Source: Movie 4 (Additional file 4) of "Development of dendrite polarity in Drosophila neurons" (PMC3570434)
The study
The authors film sensory (dendritic arborization) neurons in living Drosophila embryos and larvae at successive stages of dendrite outgrowth, to examine how microtubules are oriented in dendrites and where dendritic and axonal markers localize.

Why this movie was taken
It is the stage 4 example in a series covering all stages; stage 4 is defined by branched dendrites with more secondary branches visible. A living embryo expresses EB1-GFP in all neurons (elav-Gal4 driver). EB1-GFP (single channel, white) binds growing microtubule ends, which can appear as moving bright spots ("comets"); the direction of a comet is used to read microtubule polarity. Stars added by the authors mark some examples. Many bright cells down the middle of the group are neurons with ciliated, unbranched dendrites, which were not analysed. Older embryos carried a temperature-sensitive paralytic mutation (shi ts1) and were warmed to limit movement; whether this embryo did is not stated. Single confocal view; printed clock 0 to 311 s, 184 frames, about 1.7 s apart. Scale not given.

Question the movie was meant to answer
In which direction, relative to the cell body, do EB1-GFP comets move in the dendrites at this stage?

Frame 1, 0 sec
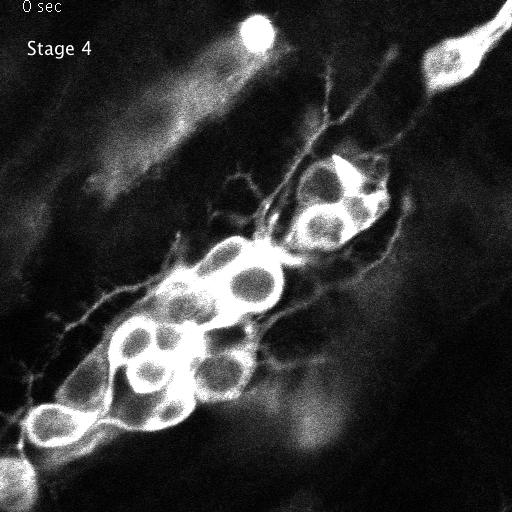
These are peripheral sensory neurons of a Drosophila embryo, packed in a cluster while their dendrites grow out beneath the epidermis. Each dendrite is built around microtubules, polarised tracks whose orientation helps decide which motors carry which cargo in. EB1-GFP, expressed in all neurons, briefly binds the growing plus end, so a comet moving away from the cell body reports a plus-end-out microtubule, and one moving toward it reports minus-end-out. In other work, mature Drosophila dendrites are mostly minus-end-out and axons plus-end-out; the question is whether branching dendrites have that arrangement yet.

The arbors have passed simple outgrowth: one main dendrite leaves the cluster and forks into two long branches, while others extend along its flanks with short side twigs, probably young secondary branches. Much of the EB1-GFP is unbound and fills the cytoplasm, leaving the nuclei as darker ovals and outlining even thin dendrites. The densely packed somata, including the ciliated neurons along the middle, are near saturation, so comets there would be hidden; the thin dendrites offer a better view. A few dendritic spots are brighter, but a still frame cannot tell a growing end from a varicosity or branch point, so polarity is not yet readable.

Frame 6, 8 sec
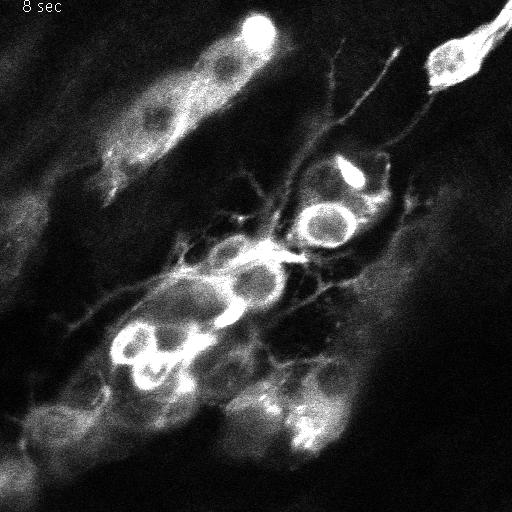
The neurons hold still for the first 6 seconds, then between 6 and 8 seconds a different depth of the cluster comes into view. Many somata fade together while two previously blurred cells beside the cluster sharpen, yet the bright landmarks barely shift sideways. That is too fast and widespread for growth or loss of EB1-GFP. A muscle twitch or refocusing could each explain it.

The new plane supports a branched arbor: the dendrite on the cluster's other flank now shows thin interconnecting or overlapping processes near its base, probably secondary branches. One arm of the main fork appears longer and the other has a brighter tip, but neither can be read as growth because the depth changed. Before the shift, a bright spot sat at the tip of a short flanking dendrite without travelling, so it gives no direction. No comet can be followed across the jump, and microtubule polarity remains unread.

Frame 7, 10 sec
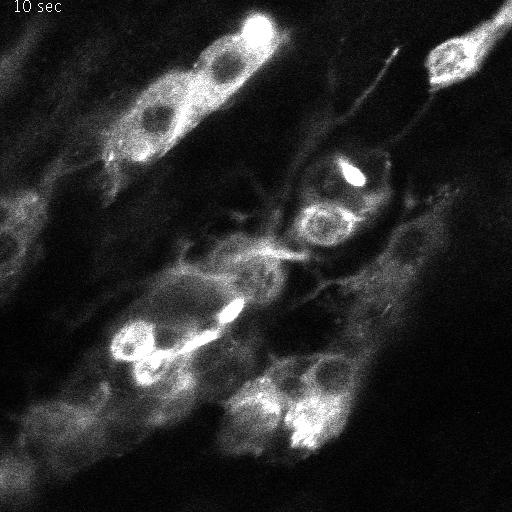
The shift in depth continues over these two seconds, so the changes reflect a new slice through the neurons rather than growth or collapse. Several central somata lose their bright cytoplasmic rims and dark nuclei and turn mottled, as expected when the section grazes the edge of a cell. The neighbouring pair beside the cluster instead shows sharper nuclei, and a faint cell on the opposite flank reveals its nucleus.

In the middle of the cluster, intensely bright rods emerge in line with the small bright somata. They are probably the unbranched dendrites of ciliated neurons.

The branched arbor is not flat: one arm of the main fork stays crisp to its bright tip while its sister nearly vanishes, as do the fine side twigs. That loss cannot be read as retraction. A short streak in the flanking cell could be a comet, but one frame gives no direction, so polarity remains unread.

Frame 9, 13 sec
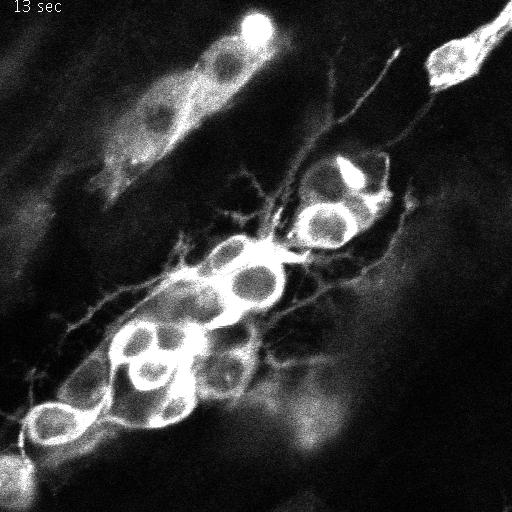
The neurons swing back to roughly their starting depth, so the apparent losses of the past few seconds were displacement out of the section, not retraction. The return is partial at 11 seconds, when a few nuclei and one flanking dendrite begin to reappear. By 13 seconds the somata again show bright cytoplasm around darker nuclei, and the faded arm of the main fork and its short side twigs are back in their former places. An out-and-back excursion within several seconds fits a muscle twitch and relaxation, though refocusing remains possible.

The presumed ciliated dendrites in mid-cluster give way to somata, while one rod persists in the cell group beyond, so that one probably spans more depth. The streak in the flanking cell is lost as that cell blurs, so it gives no direction. A short bright segment near the base of the main dendrite is a possible comet, but it needs tracking at steady depth before polarity can be read.

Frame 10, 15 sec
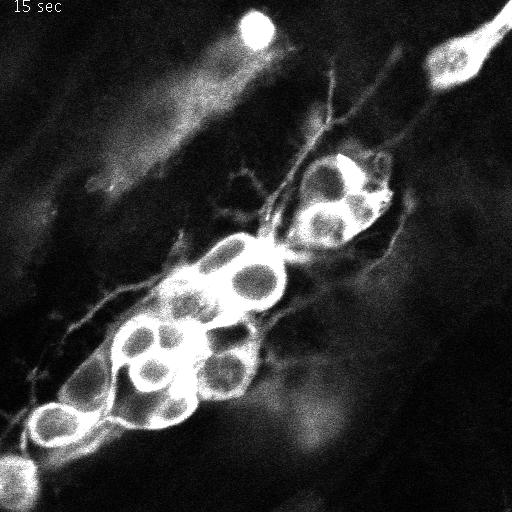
The neurons are still moving through the focal plane, so the 13-second view was a mid-return slice rather than a settled one. The neighbouring pair of cells now blurs, as at the start, while several somata in the cluster regain sharp nuclei. A slower return than the outward jump would suit a muscle relaxing after a twitch, though this remains a guess.

The arbor's layering becomes clearer. The main shaft and one arm of its fork sharpen together, while the bright-tipped arm dims along with the thin network on the opposite flank, so sister branches lie at different depths. Near the cluster, the main dendrite resolves into closely parallel strands, probably separate dendrites or branches running together rather than one process that has split.

The bright segment at that base softens without clearly advancing. It could be an overlap of these strands as easily as a comet, so polarity is still unread.

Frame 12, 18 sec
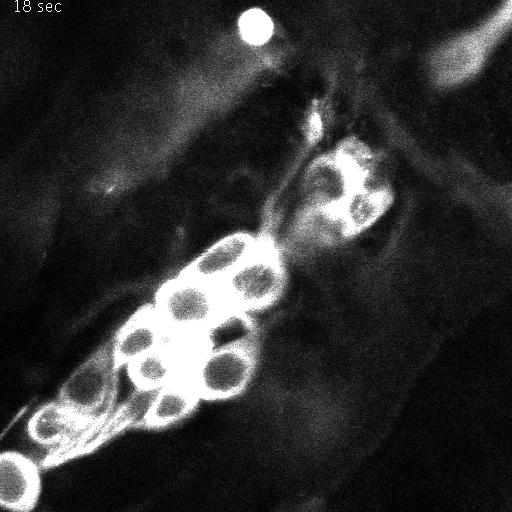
The neurons keep moving through the focal plane, and the section now passes mainly through their somata rather than their dendrites. The fork's two arms, the side twigs and both flanking dendrites fade almost together by 18 seconds, while several somata show clean dark nuclei. Such a coordinated change means displacement, not retraction. The plane has probably passed its starting depth, so the simple twitch-and-return I suggested at 13 seconds now looks incomplete; drift, overshoot or refocusing could each explain it.

At the end of the cluster opposite the main dendrite, fine parallel processes sharpen into a bundle. They are probably axons gathering into the sensory nerve, though this view does not trace each to its soma. Beside the fork, a faint patch sharpens into a bright spindle reached by a shaft from the cluster. It may be the end of a ciliated dendrite, which would support separate processes running together.

No comet can be followed through this change in depth.

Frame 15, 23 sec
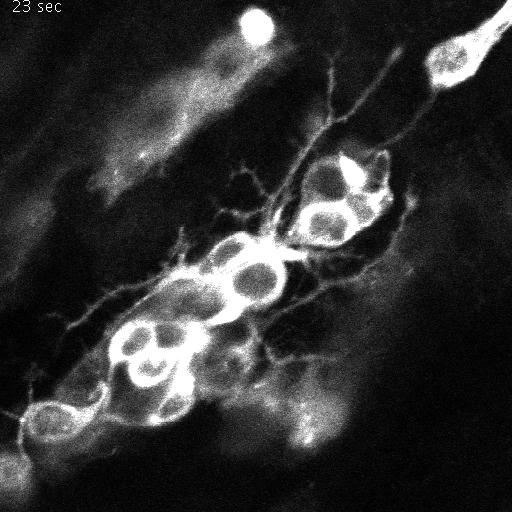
The arbor is intact: the neurons move back through the focal plane and their dendrites reappear in their former places, confirming that the 18-second fading was displacement. The plane holds or goes slightly deeper until 20 seconds, then reverses quickly. By 22 seconds the flanking dendrite and side twigs begin to return, and by 23 seconds both arms of the fork, the fine twigs and the branched processes on the opposite flank are sharp, while the presumed axon bundle fades.

This opposite behaviour separates two compartments by depth: dendrites spread in one thin layer, probably just beneath the epidermis, with many somata and the gathering axons in a different one. Both fork arms are now sharp together, so the depth difference I described at 15 seconds must be small or due to tilt. The bright spindle blurs as the fork crisps beside it, supporting a separate, probably ciliated process.

Dendrites are readable again, but no comet can yet be tracked.

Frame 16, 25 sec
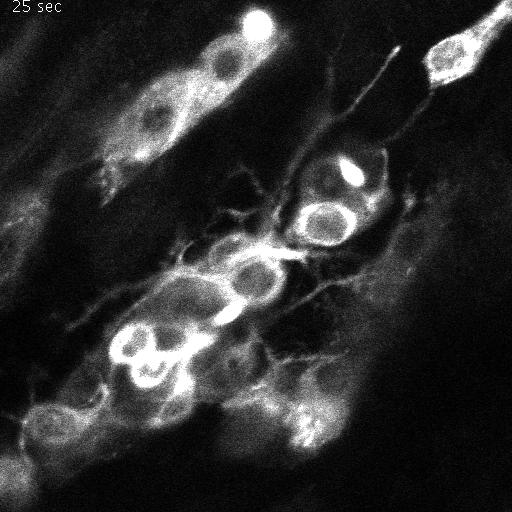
The neurons have moved on through the focal plane in the same direction, bringing back roughly the slice seen at 8 to 10 seconds. The neighbouring pair of cells regains sharp nuclei, and faint cells on the opposite flank show theirs. The dendritic layer therefore lies between these cells and the depth of the presumed axon bundle. Mid-cluster, compact rods stay intense while the surrounding somata dim, as expected if ciliated dendrites project out of the soma layer, probably toward the body surface.

The arbor is tilted within its layer, so "one thin layer" at 23 seconds was too simple: the main shaft and one fork arm blur while the bright-tipped arm stays crisp, suggesting that it climbs toward the neighbouring pair. Its tip has not advanced, so the sharper spot there is not evidence of growth. The bright segment at the base of the main dendrite dims almost in place, which favours overlapping strands over a comet. Polarity remains unread.

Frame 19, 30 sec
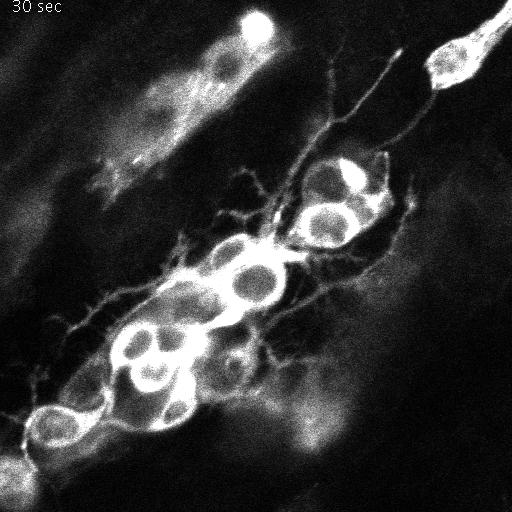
The neurons sink back through the focal plane toward the slice seen at 23 seconds, restoring the dendritic layer without visible growth. They hold nearly still until 27 seconds, then the fork's faded arm, main shaft and flanking dendrites sharpen by 28 to 30 seconds as the neighbouring pair blurs. This repeated reversal suits muscle-driven movement, though refocusing is not excluded.

The arbor is now clearer than in most earlier views. One flanking dendrite bears short side spikes, probably young branches, and the opposite one can be followed along a long curve to a bright swelling. The main shaft again shows parallel strands near its base. An isolated mid-cluster rod now merges with bright soma cytoplasm, supporting its identity as a ciliated neuron's dendrite.

The bright segment at the main dendrite's base is still in place, further weakening the comet reading; the fork's bright tip has not clearly advanced either. Polarity remains unread, but a steady hold here would allow tracking.

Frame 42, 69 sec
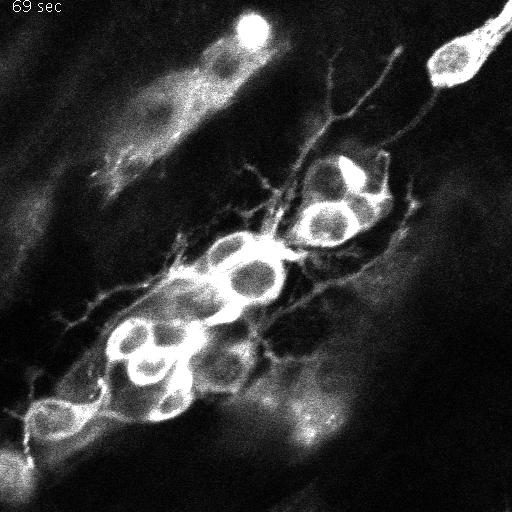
The neurons finally hold nearly steady, and microtubule growth in a dendrite can now be read. In the flanking dendrite nearest the clustered somata, an EB1-GFP comet enters near the free tip at about 30 s and runs steadily toward the cluster, covering roughly two-thirds of a large nucleus's length by 69 s. A second sets off behind it from the tip at about 54 s, and a shorter run between about 57 and 74 s heads the same way near the dendrite's base. If this dendrite arises from the cluster, as its thicker base and branched free end suggest, plus ends are growing toward the cell body, so these microtubules are minus-end-out.

In the bright-tipped fork arm, a brighter spot creeps toward the fork, much more slowly and with near-stalls. It could be a pausing comet or a small swelling, so it is weak evidence.

The larger dendrites keep their form and neither fork arm clearly lengthens, so any net growth is too slow to see here. The hooked twig beside the main shaft straightens, which may be remodelling of a young branch, although a slight tilt could contribute. Spots also come and go throughout in the elongated peripheral cells, consistent with microtubule growth there.

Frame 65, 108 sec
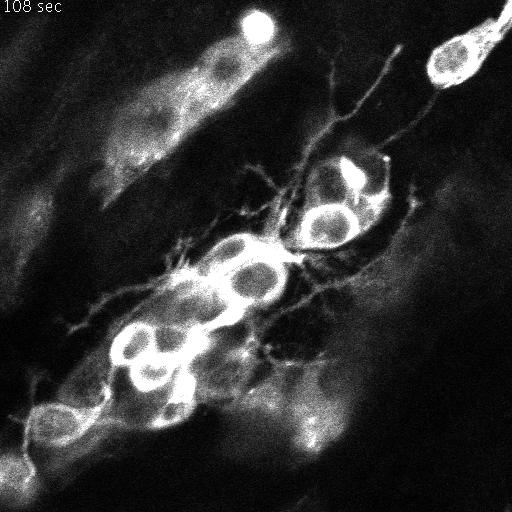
Microtubules keep growing inward in the flanking dendrite nearest the clustered somata: the first EB1-GFP comet can be followed until about 93 s, halfway down the dendrite, and the second pauses near the tip before moving on behind it. Two successive runs in the same direction make a minus-end-out population likely here. The opposite, curved dendrite gives the contrary case, with one fairly fast comet moving outward between about 63 and 85 s, as a plus-end-out microtubule would. The young arbor therefore already looks mixed, although the outward reading rests on a single run.

The finest processes change shape meanwhile. At the base of the inward-running dendrite, one short spike broadens, looks forked by about 88 to 95 s, and becomes several prongs by 108 s. The long dendrite beside it stays much the same, so this is probably local, actin-driven filopodial remodelling, the kind of exploration that can precede a stable branch. Depth drift could still contribute, since a large dim soma gradually loses its nuclear outline and the weaker fork arm fades.

The bright segment at the main dendrite's base is still in place, so it is very unlikely to be a single comet.

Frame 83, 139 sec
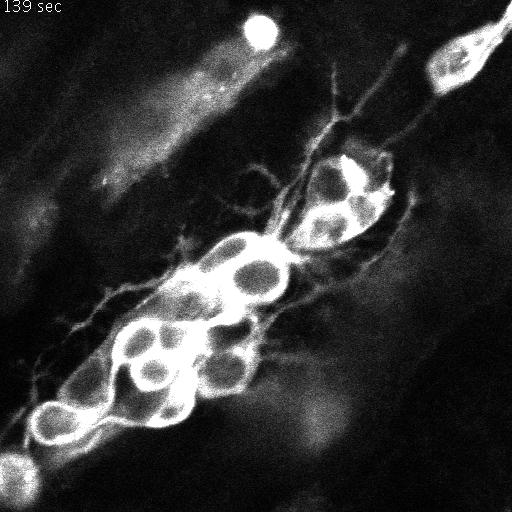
The neurons hold nearly steady until about 134 s, and dendritic microtubules go on growing mainly toward the cluster. The second comet in the flanking dendrite nearest the somata passes the midpoint and nears the lower half by 139 s. From about 122 s a fainter one starts below the fork and moves down the main shaft toward the cell bodies, the first inward run there. Both suit minus-end-out microtubules.

The peripheral cell beside the cluster shows the same process outside a dendrite. An EB1-GFP spot appears over one nucleus at about 112 s, crosses it and leaves its far edge by about 136 s, at a speed similar to the dendritic comets. It is therefore probably a growing microtubule running above or below the nucleus.

By 139 s the cells shift through the focal plane toward the slice that favours somata over the neighbouring cell pair. A dim soma on the cluster's flank gains a bright rim and clear nucleus while the pair blurs, so this is displacement, probably muscle-driven, not a rise in EB1-GFP. The pronged twig's apparent loss then cannot be called retraction. The new slice separates the main shaft into distinct strands, supporting bundled processes, and the fork's arms differ in sharpness, consistent with their different depths.

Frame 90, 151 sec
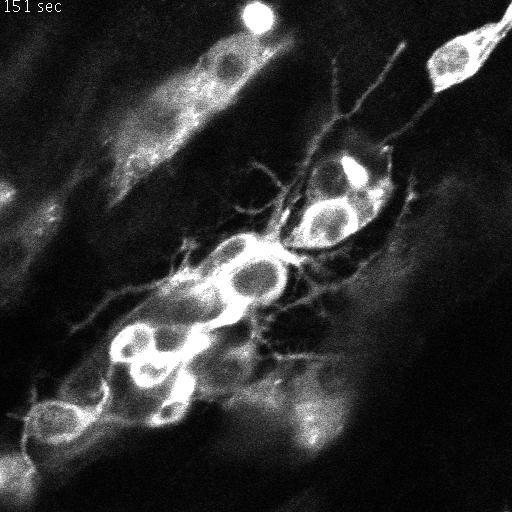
The neurons rise back out of the soma layer, so the 139-second change was displacement, and the pronged twig was never retracted. They stay deep, or sink slightly further, until 142 seconds. By 146 seconds the movement has reversed, and it continues to 151 seconds: the flank soma loses its rim and nucleus, a peripheral cell regains its nucleus, and the twig reappears, still pronged.

Beside that fading soma, the neurons expose a comb of short spikes and fine branches near the base of the flanking dendrite. They come into view as the depth changes, so they are probably existing young branches or filopodia rather than sudden outgrowth. The fork's arms swap sharpness as before. A bright rod in the neighbouring group stands out as its somata dim, as expected of a ciliated dendrite.

The dendrite nearest the clustered somata stays readable through this change. A new EB1-GFP comet sets out from near its tip at about 142 seconds, heading inward, while another has begun near its base and moves outward. Growth in opposite directions within one dendrite would mean that it holds microtubules of both orientations, though these few seconds alone are too short to be sure. The segment at the main dendrite's base sharpens nearly in place, so it is not one of these comets.

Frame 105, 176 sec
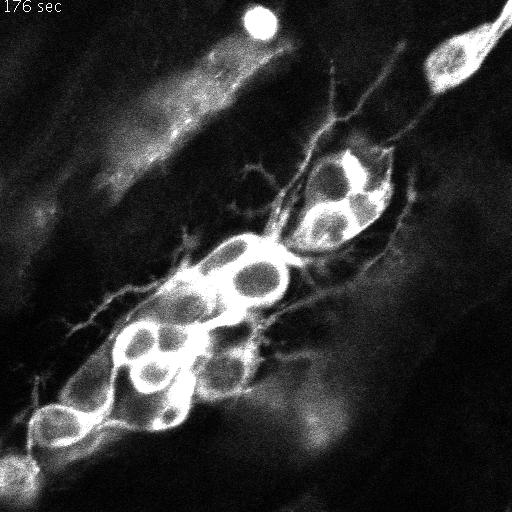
The flanking dendrite nearest the clustered somata now contains microtubules growing both ways. The inward EB1-GFP comet advances about a third of the way down from the tip, while the outward one climbs from the base, and a second short outward run starts behind it at about 155 seconds. From about 161 seconds the main shaft adds another comet moving from below the fork toward the cell bodies. Dendritic polarity at this stage is therefore mixed, with minus-end-out growth in both processes and plus-end-out growth in at least one.

The neurons hold nearly steady until about 163 seconds, then sink gradually toward the soma layer by 176 seconds. The soma on the cluster's flank regains its dark nucleus and bright rim, a dim mid-cluster soma regains a nuclear outline, and the peripheral pair blurs. This takes several seconds, slower than the earlier jumps, so slow body-wall relaxation or focus drift fits better than a twitch.

The comb of short spikes fades with depth, so its loss is not retraction. The bright segment at the main dendrite's base disappears as parallel strands sharpen there, favouring a depth-dependent overlap or another process over a comet.

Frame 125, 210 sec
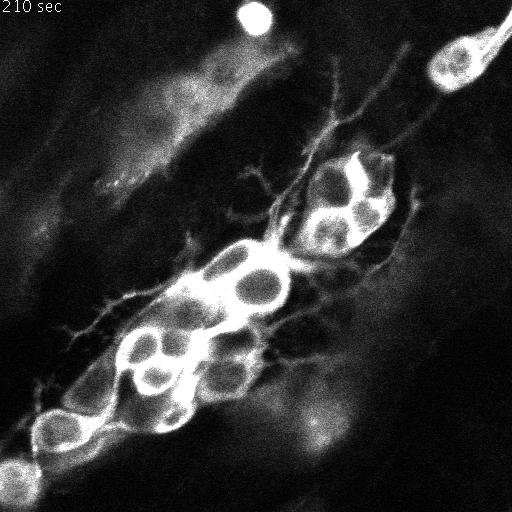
Two oppositely growing microtubules pass each other in the same dendrite. In the flanking dendrite nearest the clustered somata, the inward comet and the outward one converge and meet halfway along at about 207 to 209 seconds. Drift or stretch of the tissue would carry both spots the same way, so this crossing is strong evidence for mixed polarity: one microtubule minus-end-out and one plus-end-out, if the dendrite arises from the cluster. Each comet needs about a minute to cover the length of a large nucleus. On the main shaft, another bright comet starts below the fork at about 180 seconds and moves steadily toward the cell bodies.

The main fork and long flanking dendrites keep their form, showing that any net extension is slow. Beside the main shaft, the twig that curved in a near-loop looks more open and forked by the end. This could be exploratory remodelling of a young branch, but a slow depth drift is an alternative, since a small soma at the cluster's end gradually reveals more of its nucleus.

At 210 seconds the clustered somata jolt away from the fork by a small fraction of a nucleus, probably a slight tissue movement.

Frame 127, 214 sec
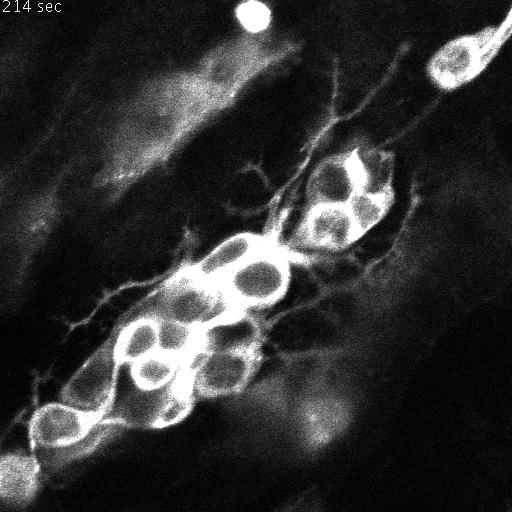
The embryo's tissue springs back from the jolt at 210 seconds. The somata slide toward the fork of the main dendrite by about a sixth of a large nucleus's length, while the fork moves only a third as far, so the stretch between them shortens. This returns the neurons close to their arrangement at 209 seconds, before the jolt. It is a brief strain and recovery, not lasting compression, dendrite retraction or growth. A small twitch of the body wall is a likely cause, though nothing here reports muscle activity.

The unequal movement shows that young dendrites are stretched and relaxed slightly as the tissue moves, and that a spot must be judged against its own dendrite over many seconds. The comets in the flanking dendrite and main shaft meet that test, since they have kept moving for tens of seconds and in opposite directions.

The curved twigs beside the main shaft keep their form, so no new branching is evident. In the flanking peripheral cell, a few EB1-GFP spots remain near one end, consistent with microtubule growth.

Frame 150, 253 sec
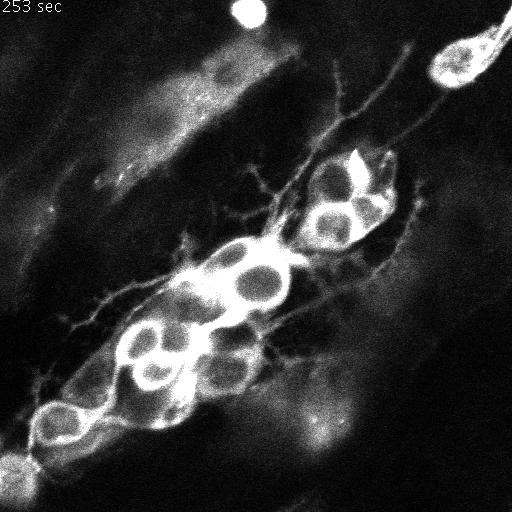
The main dendrite now shows mixed microtubule polarity as well. One EB1-GFP comet continues down the shaft from below the fork toward the cell bodies, while another rises from near the side twigs toward the fork from about 228 seconds. The authors' stars follow the outward one at 248 to 251 seconds, so they too read it as a comet. Growth away from the soma reports a plus-end-out microtubule, and the inward one beside it a minus-end-out microtubule; they may lie in the same process or in closely parallel ones.

The flanking dendrite nearest the somata keeps the same pattern. Its outward comet goes on past the midpoint toward the tip until about 241 seconds, the inward one moves on toward the base, slowing for a while on the way, and another inward run starts near the tip at about 227 seconds.

The fork arms and long dendrites show no clear net growth, while the upper twig beside the shaft ends straighter with a short fork. With the thicker dendrites steady, this is probably filopodial remodelling, although slight tilt is not excluded. The stretch between somata and fork fluctuates only slightly. EB1-GFP spots still come and go in the flanking peripheral cell.

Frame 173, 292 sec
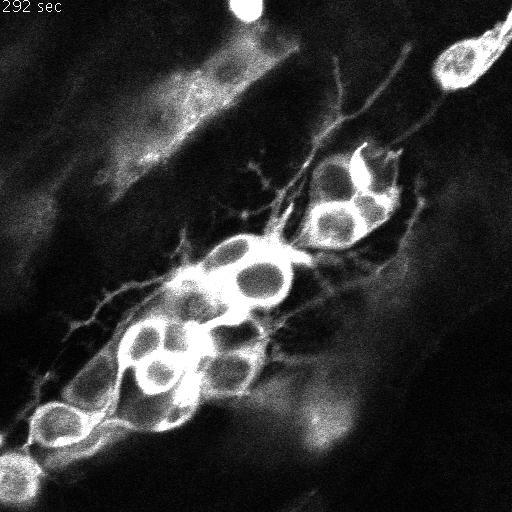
Microtubules grow in both directions along the main dendrite, and the authors mark one of each. The outward comet starred at 248 to 251 seconds is starred again at 255 seconds, farther toward the fork, and continues that way. An inward comet passes it on the shaft at about 260 seconds and reaches the level of the side twigs. From 275 to 282 seconds the stars follow a different spot that starts below the fork and moves toward the cell bodies, at about one large nucleus's length per minute or slightly faster. The shaft therefore shows both plus-end-out and minus-end-out growth at this stage. The compact spot near the side twigs at 285 seconds lies too far ahead to be the starred comet and is probably a separate one.

The shaft contains closely parallel strands, so the two orientations may belong to neighbouring processes instead of one dendrite.

The neurons drift slowly in depth without clear net growth of the fork arms. The neighbouring group's rod narrows to a curved point, supporting its identity as a ciliated dendrite. A bright rod also sharpens at the main dendrite's base, so the recurring segment there may be another such dendrite.

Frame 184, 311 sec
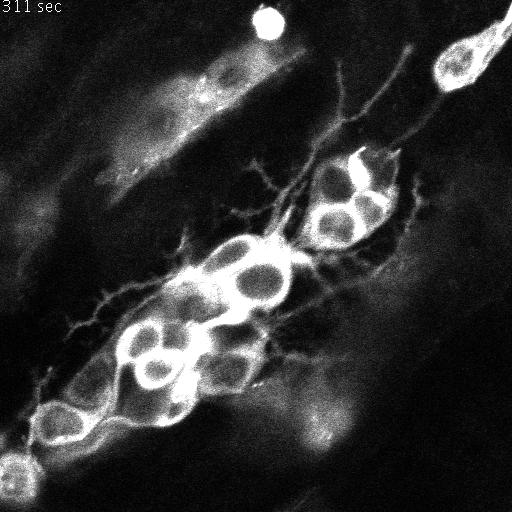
The neurons end the movie with their arbor intact and microtubules still growing along the main shaft in both directions. The outward comet advances further toward the fork, a little more slowly, while inward ones approach the level of the side twigs. Neither fork arm has clearly lengthened over five minutes, so microtubule growth is not matched by visible extension of these dendrites; most of it probably renews the tracks inside them.

The fine branches beside the main shaft change again. The upper twig becomes a continuous stalk with a short forked tip. On the lower one, a bright bead that had been nearly still slides a short way toward the twig's tip and fades after about 300 seconds, leaving the twig smoother. The bead could be a microtubule end growing outward or a shifting swelling. Several thin dendrites sharpen together, so a small depth change probably contributes.

Just outside a dim soma on the opposite flank, a bright EB1-GFP spot becomes distinct at about 300 seconds and moves slowly toward that soma, ending as a short double streak. Its movement suits a comet, but it may lie in the blurred cell beyond, so it adds nothing firm about dendritic polarity. Spots in the peripheral cell keep rearranging, consistent with microtubule growth there.

